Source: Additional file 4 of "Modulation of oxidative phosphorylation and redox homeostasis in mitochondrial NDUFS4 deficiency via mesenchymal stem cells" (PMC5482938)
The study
The authors co-culture MSCs with mouse or human fibroblasts lacking NDUFS4, a complex I subunit, and test whether the MSCs affect the fibroblasts' mitochondria and metabolism.

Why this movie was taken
It is part of the live imaging of co-cultures. By its caption it shows an NDUFS4-deficient mouse fibroblast (immortalised embryonic knockout line) with mouse MSCs. Red: fibroblast mitochondria (Cox8a RFP). Green: MSC mitochondria (Cox8a GFP). Nuclei and cell outlines are not labelled. Single two-colour panel, 21 frames, no printed clock or scale bar. The methods state one image every 30 s for 8 min, which does not match 21 frames, so the exact timing is unsure. A companion file (Additional file 5) shows a human co-culture with the same colours; no label in the frames confirms the species, so a swap of the two files cannot be excluded.

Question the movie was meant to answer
Where are the MSC-labelled mitochondria relative to the fibroblast, and how do mitochondria of either colour behave over several minutes?

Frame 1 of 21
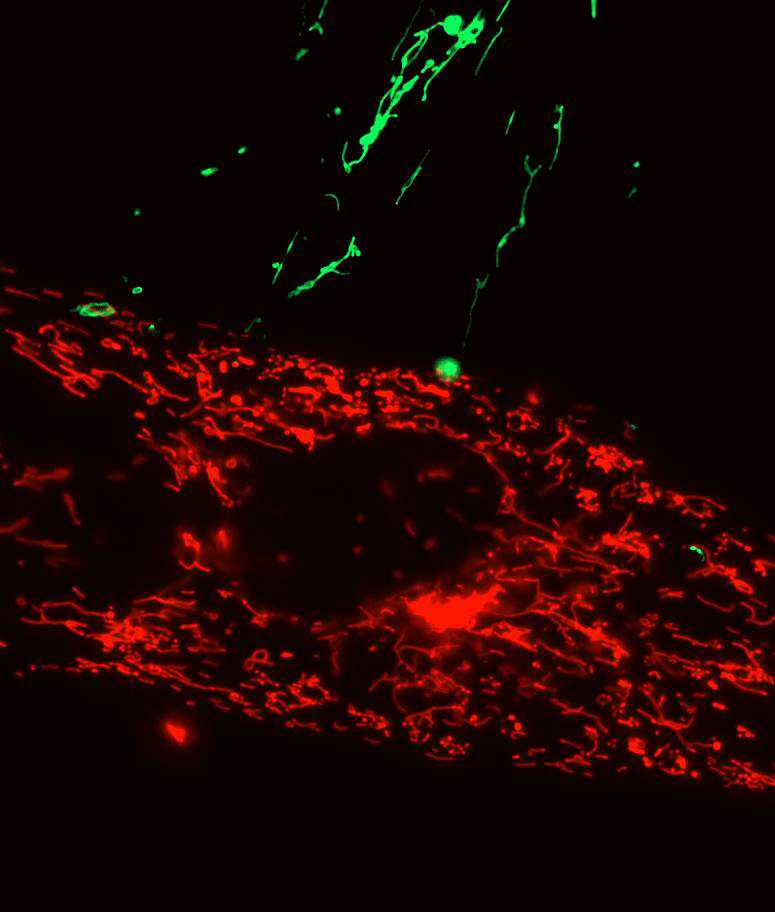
Two cells meet here, each reporting only its own mitochondria. The Cox8a tags, probably matrix-targeted, show where mitochondria are and what shape they take, but not how well they respire. The fibroblast lacks NDUFS4, which in other work is needed for stable complex I, so NADH oxidation and proton pumping should be reduced. Mitochondria normally travel along microtubules and balance fusion against fission. The experiment asks whether mitochondria supplied by MSCs enter this cell, and how both populations behave.

The fibroblast is spread, and its RFP mitochondria surround a large, sparsely filled oval that is probably the nucleus. Short rods and granules mix with longer, branched tubules, so the network is partly fragmented but not collapsed; a dense mass beside the nucleus may be crowded mitochondria in a thicker region. The MSC mitochondria form long, roughly parallel threads pointing at the fibroblast, as expected inside narrow processes, although no membrane is labelled.

At the fibroblast's margin sit a rounded GFP body and a ring-like one, both with some RFP signal. Deeper in, a tiny GFP pair with a short tail lies against an RFP tubule. It could be a transferred mitochondrion, but a fragment above or below the cell would look the same, and its arrival was not seen.

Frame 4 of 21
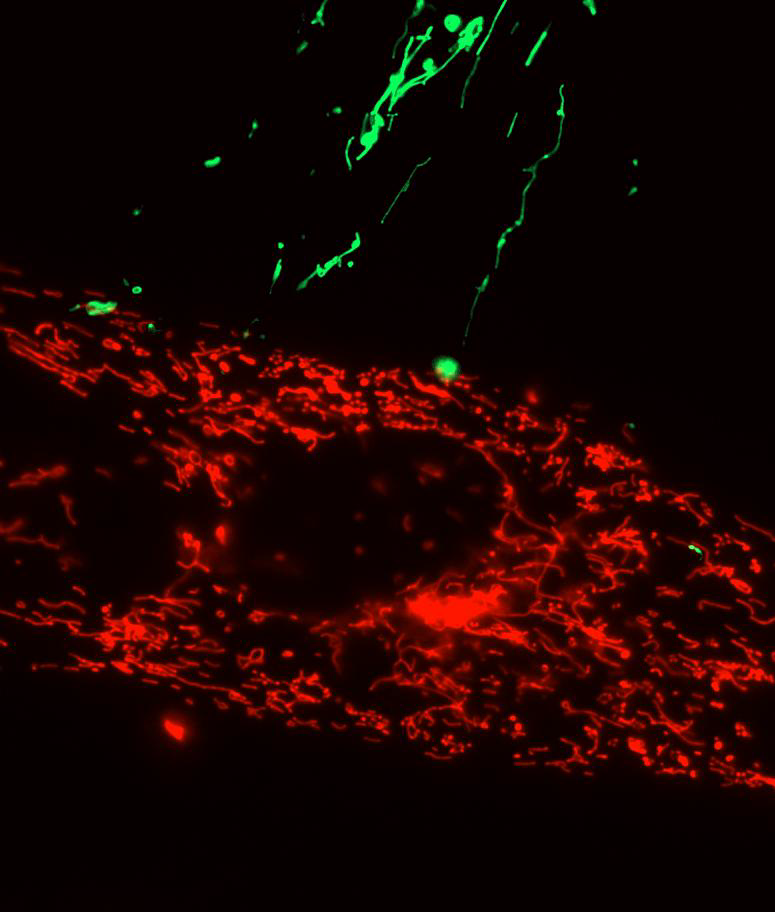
Both cells are actively transporting and remodelling their mitochondria, but no MSC mitochondrion is seen crossing into the fibroblast. In the fibroblast's tapering flank, an RFP tubule lengthens, a rod separates from its tip, and the rod then moves outward. This fits pulling by a microtubule motor followed by fission, so NDUFS4 loss has not stopped this cell from powering mitochondrial movement; glycolytic ATP may contribute.

In the MSC, two threads pointing at the fibroblast meet end to end by frame 3 and stay joined. This may be fusion, though touching ends would look alike. A neighbouring thread thins and stretches toward the fibroblast, as if pulled by motors.

The rounded GFP body at the border hardly moves, while the ring-like one becomes more compact. A fainter GFP speck within the RFP network shifts a short way and touches a rounded RFP mitochondrion by frame 3, so not every such fragment is immobile; it could be inside the fibroblast, or above or below it. The tiny GFP pair stays put as a second RFP tubule extends to it. RFP overlap on the pair rises at frame 4, through stacking in depth or matrix mixing; one frame cannot tell.

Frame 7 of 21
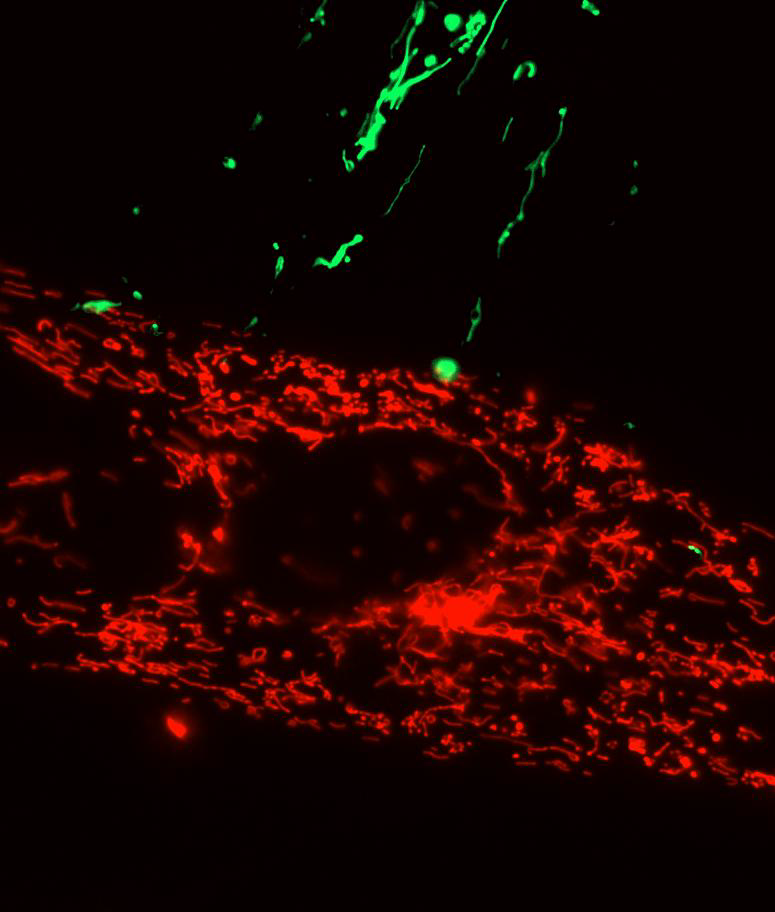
The MSC shortens its leading mitochondrion near the fibroblast instead of delivering it. The thread aimed at the rounded GFP body is really two mitochondria in line: a narrow gap already separates a short leading piece from the long thread behind it. That gap widens by frame 5 and is several times wider by frame 7, as the leading piece bends, stops just short of the body, and contracts into a short spindle with a swelling. The long thread's near end draws back slightly while its rear end slides toward the fibroblast, bunching it where two threads joined earlier. That join still holds, so it was more than a passing touch. Loss of motor tension on the leading piece probably lets it shorten; no new fission is needed.

Another MSC rod curls from straight to an open ring over three frames, perhaps because its ends lost their hold on microtubules; in other cells, such rings can also reflect stress, including from imaging light.

In the fibroblast, a tubule skirting the probable nucleus loses its link to the branched network, by fission or a shift in depth. The GFP speck stays against its RFP mitochondrion, while the rounded body and tiny pair stay put, so there is still no visible transfer.

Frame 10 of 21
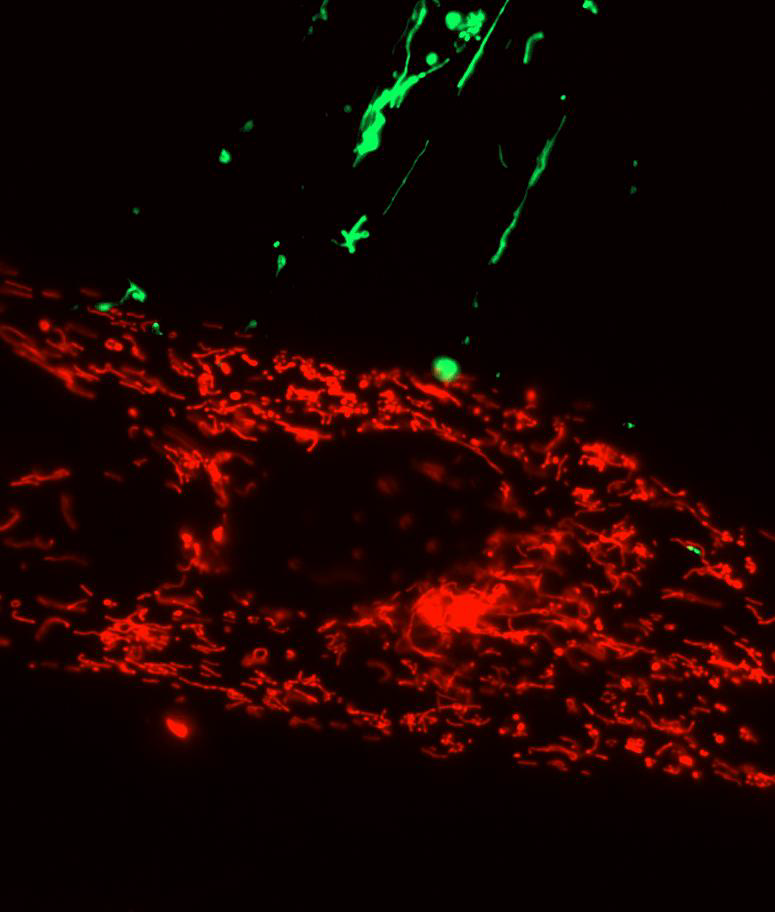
The MSC mitochondria are changing shape quickly, and the one clear movement at the fibroblast's edge leads away from it. The compact GFP body there, the earlier ring-like one, extends an arm by frame 9 to a neighbouring granule. By frame 10 much of its signal has shifted to that end, leaving a smaller remnant. Motor pulling along a microtubule, perhaps with fusion to the granule, would explain this; contact alone could look similar. The RFP overlap it carried does not travel with it, so the two labels were probably stacked there, not mixed.

Farther back, a wavy MSC rod sprouts a branch and contracts into a star, while the long thread loses its kinks and straightens, as if under tension. The curled rod reopens into a hook, so its ring shape was reversible and is weak evidence of lasting stress.

The short spindle near the rounded body fades to a few dots, by fragmentation or loss of focus. The rounded body brightens by less than a tenth meanwhile, continuing a slow rise that focus could explain, so uptake is unsupported. In the fibroblast, the RFP network keeps its mixed form, and the tiny GFP pair stays put, still overlapped by an RFP tubule.

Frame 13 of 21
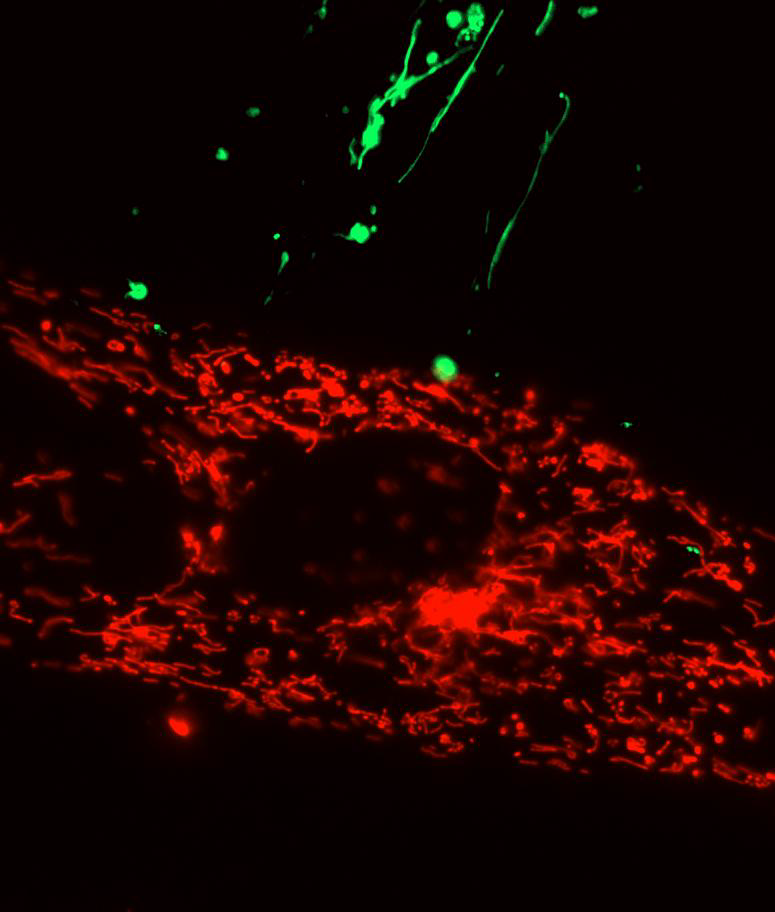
The MSC is now joining its mitochondria end to end, and still hands none to the fibroblast. A short, thin thread draws back into the MSC as a thicker neighbour extends to meet it. They touch by frame 11, kink at frame 12, then form one smooth line by frame 13. Coordinated straightening favours fusion over chance contact, though only matrix mixing would prove it. The long thread stretches from both ends: its rear reaches a granule, while its tip advances toward the fibroblast and the middle thins, as if motors pulled in opposite directions. A short, faint rod also runs steadily toward the fibroblast and ends up beside this advancing tip, so transport in that direction is active but stops short of the other cell.

Elsewhere the star collapses into a compact body with small beads beside it. The GFP body at the fibroblast's edge loses its remnant and rounds up at its outer end, probably by retraction.

In the fibroblast, a fine RFP tubule appears along the probable nuclear edge by frame 13, either extended by a motor or brought into focus. The large rounded body stays put. The tiny GFP pair loses its RFP overlap by frame 11 without losing GFP, so an RFP tubule had probably lain across it without mixing.

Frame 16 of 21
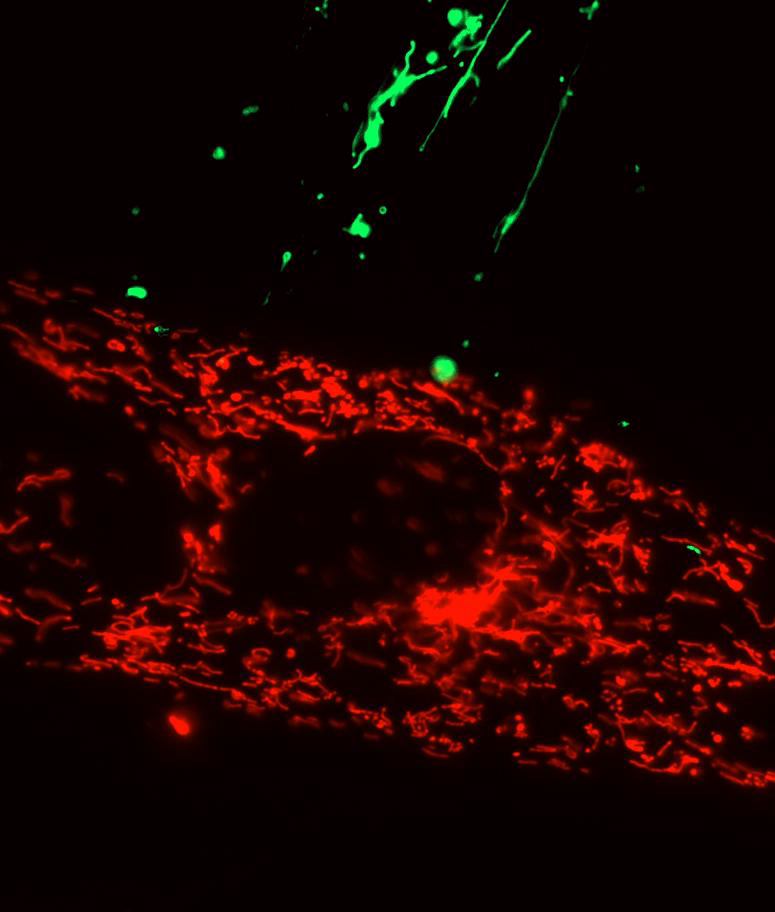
The MSC is pulling both leading mitochondrial threads back from the fibroblast, again without handing anything over. The long thread that advanced last time retracts its tip through frame 16. Its near part bunches into a swelling, a fine side branch appears beside the short rod that had run alongside, and the middle stays thin as the rear straightens deeper into the MSC. The advance was therefore probably a reversible tug between opposing motors, with the rear now winning. The end-to-end joined thread draws its tip back too and stays in one line while moving, which strengthens the case for fusion. Transport is not all backward: a thick short rod farther back, probably the one that curled earlier, moves toward the fibroblast, so individual mitochondria follow their own motors.

In the fibroblast, a curved tubule emerges beside the dense perinuclear mass and another links to a tubule near the lower margin by frame 15, through extension and perhaps fusion, or a focus change. The RFP tubule running past the tiny GFP pair loses its connection right beside the pair at frame 14, leaving free ends, by fission or a small depth shift. The pair itself closes into a short rod, so it may be one beaded mitochondrion, and keeps its own label. The large rounded body stays put.

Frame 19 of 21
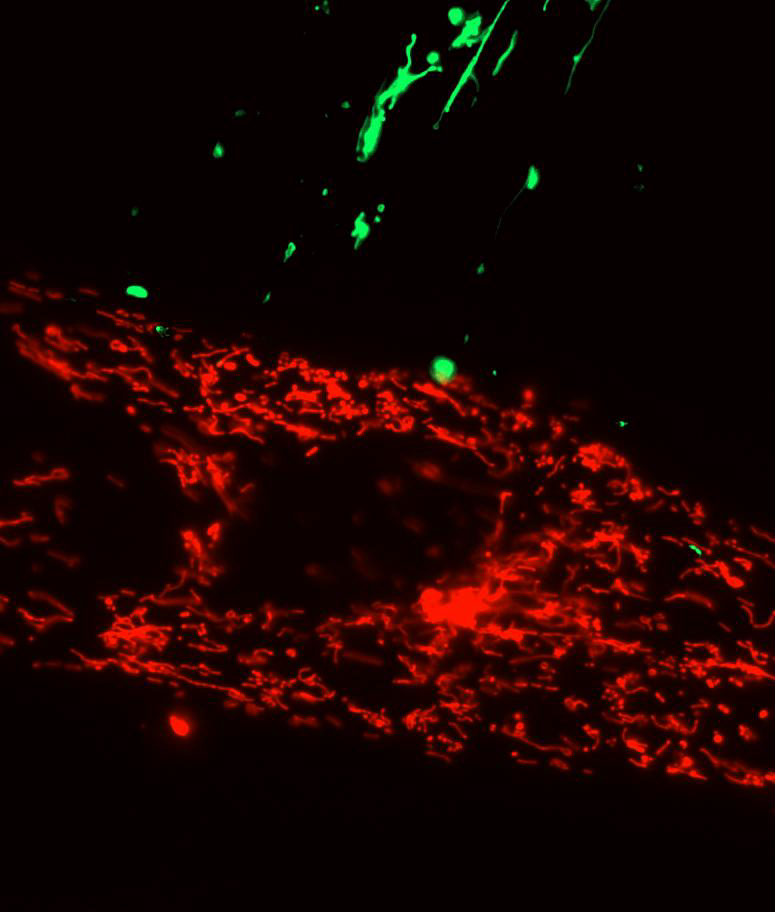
The MSC cuts its long leading thread in two, and the pieces move apart. By frame 17 the bunched swelling has slid well back from the fibroblast and the stretch behind it has narrowed almost to nothing. By frame 18 that stretch is gone, leaving a compact body while the rear piece withdraws into the MSC; by frame 19 a fine tail extends from the body toward the fibroblast. Fission under tension fits best, and pulling force alone can drive fission in other cells (PMC10998583), though part may have left focus. This is not the pair that joined most recently: that thread stays in one line, retracts its tip until frame 18 and then holds. The thick short rod farther back also hardly moves.

The fibroblast also loses connections. The arc along its probable nuclear edge opens, one end curling into a hook, and the curved tubule and lower-margin link reported last time disappear. Beside the tiny GFP pair, the cut RFP tubule divides again into two short pieces. Fission or focus shift could explain these losses; none signals network collapse.

The tiny GFP rod looks two-lobed again, supporting a single beaded mitochondrion or two in contact. It and the large rounded body stay put, with no visible transfer.

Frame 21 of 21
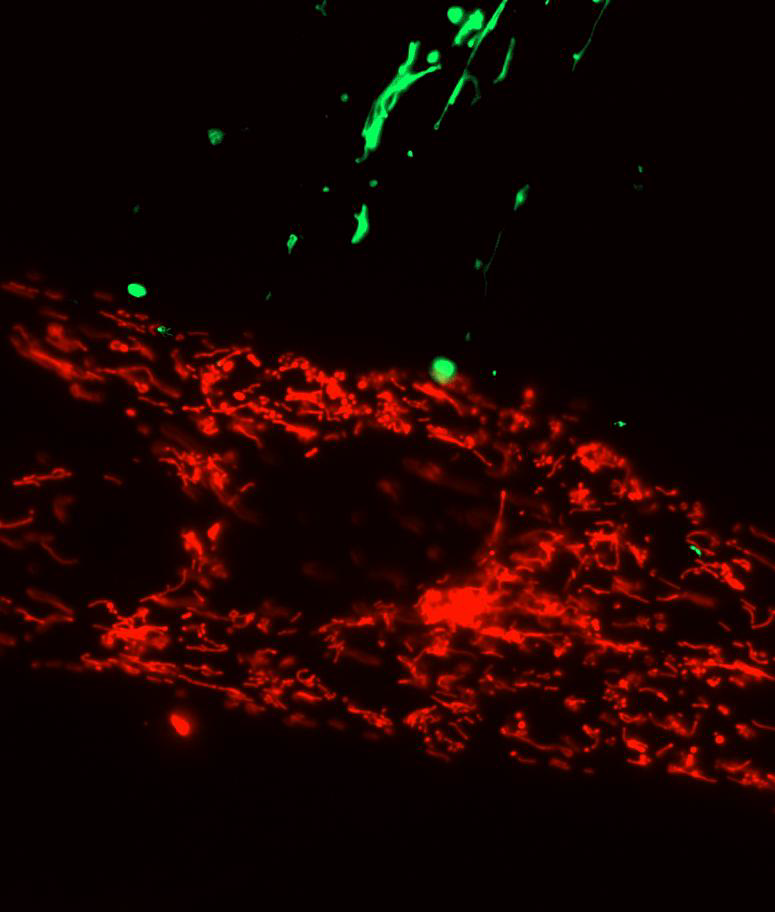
The MSC reverses one of its withdrawals but still hands no mitochondrion to the fibroblast. The compact body left by the last break shrinks and slides back toward the fibroblast, while its fine tail lengthens past a small granule. Matrix seems to flow into the tail, probably as a motor pulls a thin tubule along a microtubule, as kinesin-1 does in other cells (PMC7478960). The rear piece of the same broken thread keeps withdrawing, while the end-to-end joined thread holds its position and the thick short rod shifts a little toward the fibroblast, so motor direction is still set locally. The former star stretches into a smooth spindle.

In the fibroblast, the perinuclear hook straightens and nearby tubules close into a loop, by fusion or overlap in depth. Its mitochondria therefore stay dynamic without complex I's NDUFS4 subunit.

An RFP tubule curls beside the tiny GFP pair, which stays separate and two-lobed. The large rounded body also stays put, and the faint GFP speck is still beside its RFP mitochondrion. Any of these could have been transferred before imaging or lie outside the cell. The movie shows proximity and remodelling, but neither transfer nor metabolic rescue.

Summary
Mitochondria are pulled along the cytoskeleton by motors and reshaped by fusion and fission. Both cells do this throughout, roughly 8–10 minutes depending on the uncertain interval (24–30 s per frame).

The MSC's mitochondria remodel most visibly. Between frames 4 and 7 (about 1–3 min) a leading piece, already separate from the long thread behind it, shortens just in front of the fibroblast. By frame 13 (about 5–6 min) two other mitochondria form one smooth thread, probably by fusion, while the long thread stretches toward the fibroblast. Both draw back by frame 16 (6–7.5 min). The long thread breaks by frame 18, and its compact remnant sends out a fine tail by frame 21; the newly joined thread stays in one line. At the fibroblast's edge, a ring-like GFP body shifts outward and rounds up between frames 7 and 13, leaving its RFP overlap behind.

The NDUFS4-deficient fibroblast keeps a mixed network of rods and tubules around its probable nucleus, gaining and losing links locally. Its mitochondria remain mobile, although the tags do not measure respiration.

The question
The movie answers this partly. Most MSC-labelled mitochondria lie outside the fibroblast's RFP network, many in threads pointing toward it (frames 1–21). A rounded body sits at its margin. A tiny two-lobed GFP structure and a fainter speck lie within the network's outline throughout. Without membrane labels or depth, none can be placed inside the cell.

Behaviour is clearer: MSC threads extend, join, break and retract (frames 3, 13, 16, 18), and one short rod runs toward the fibroblast but stops short (frames 10–13). Fibroblast mitochondria remodel locally. I saw no GFP mitochondrion enter the fibroblast, no lasting mixing of the two labels that overlap alone could not explain, and no rescue. Earlier transfer remains possible, and the frames cannot settle whether the cells are mouse or human.

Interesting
1. GFP structures on or beside the fibroblast, including the rounded body and tiny pair, mostly stay put while MSC threads travel; the faint speck shifts briefly, then stays beside an RFP mitochondrion from frame 3. They may be enclosed in vesicles, stuck outside or cut off from motors. The rounded form could also mean lost membrane potential, since uncoupled mitochondria quickly become globular in other cells (PMC5762872). The contrast is clear, its cause unknown. Membrane and lysosome dyes with z-stacks would distinguish these.

2. RFP overlaps the tiny pair from frame 4 to 10, then leaves while its GFP stays steady, which argues for stacking over matrix mixing. The RFP tubule then loses its connection right beside the pair at frame 14. That could be fission at a contact or coincidence; one event cannot say. Confidence is low, because even the pair's depth is unknown. Correlative electron microscopy could locate it; photoactivatable matrix GFP could test fusion.

3. MSC mitochondria change shape reversibly: a rod curls into a ring and reopens (frames 4–10), and a branched rod becomes a star, a compact body, then a spindle (frames 7–21). Changing tension or membrane attachment could drive this. The shapes are fairly certain, the mechanism speculative, and light stress possible. Compare lower illumination, MSCs alone and mild microtubule disruption, with microtubules labelled.

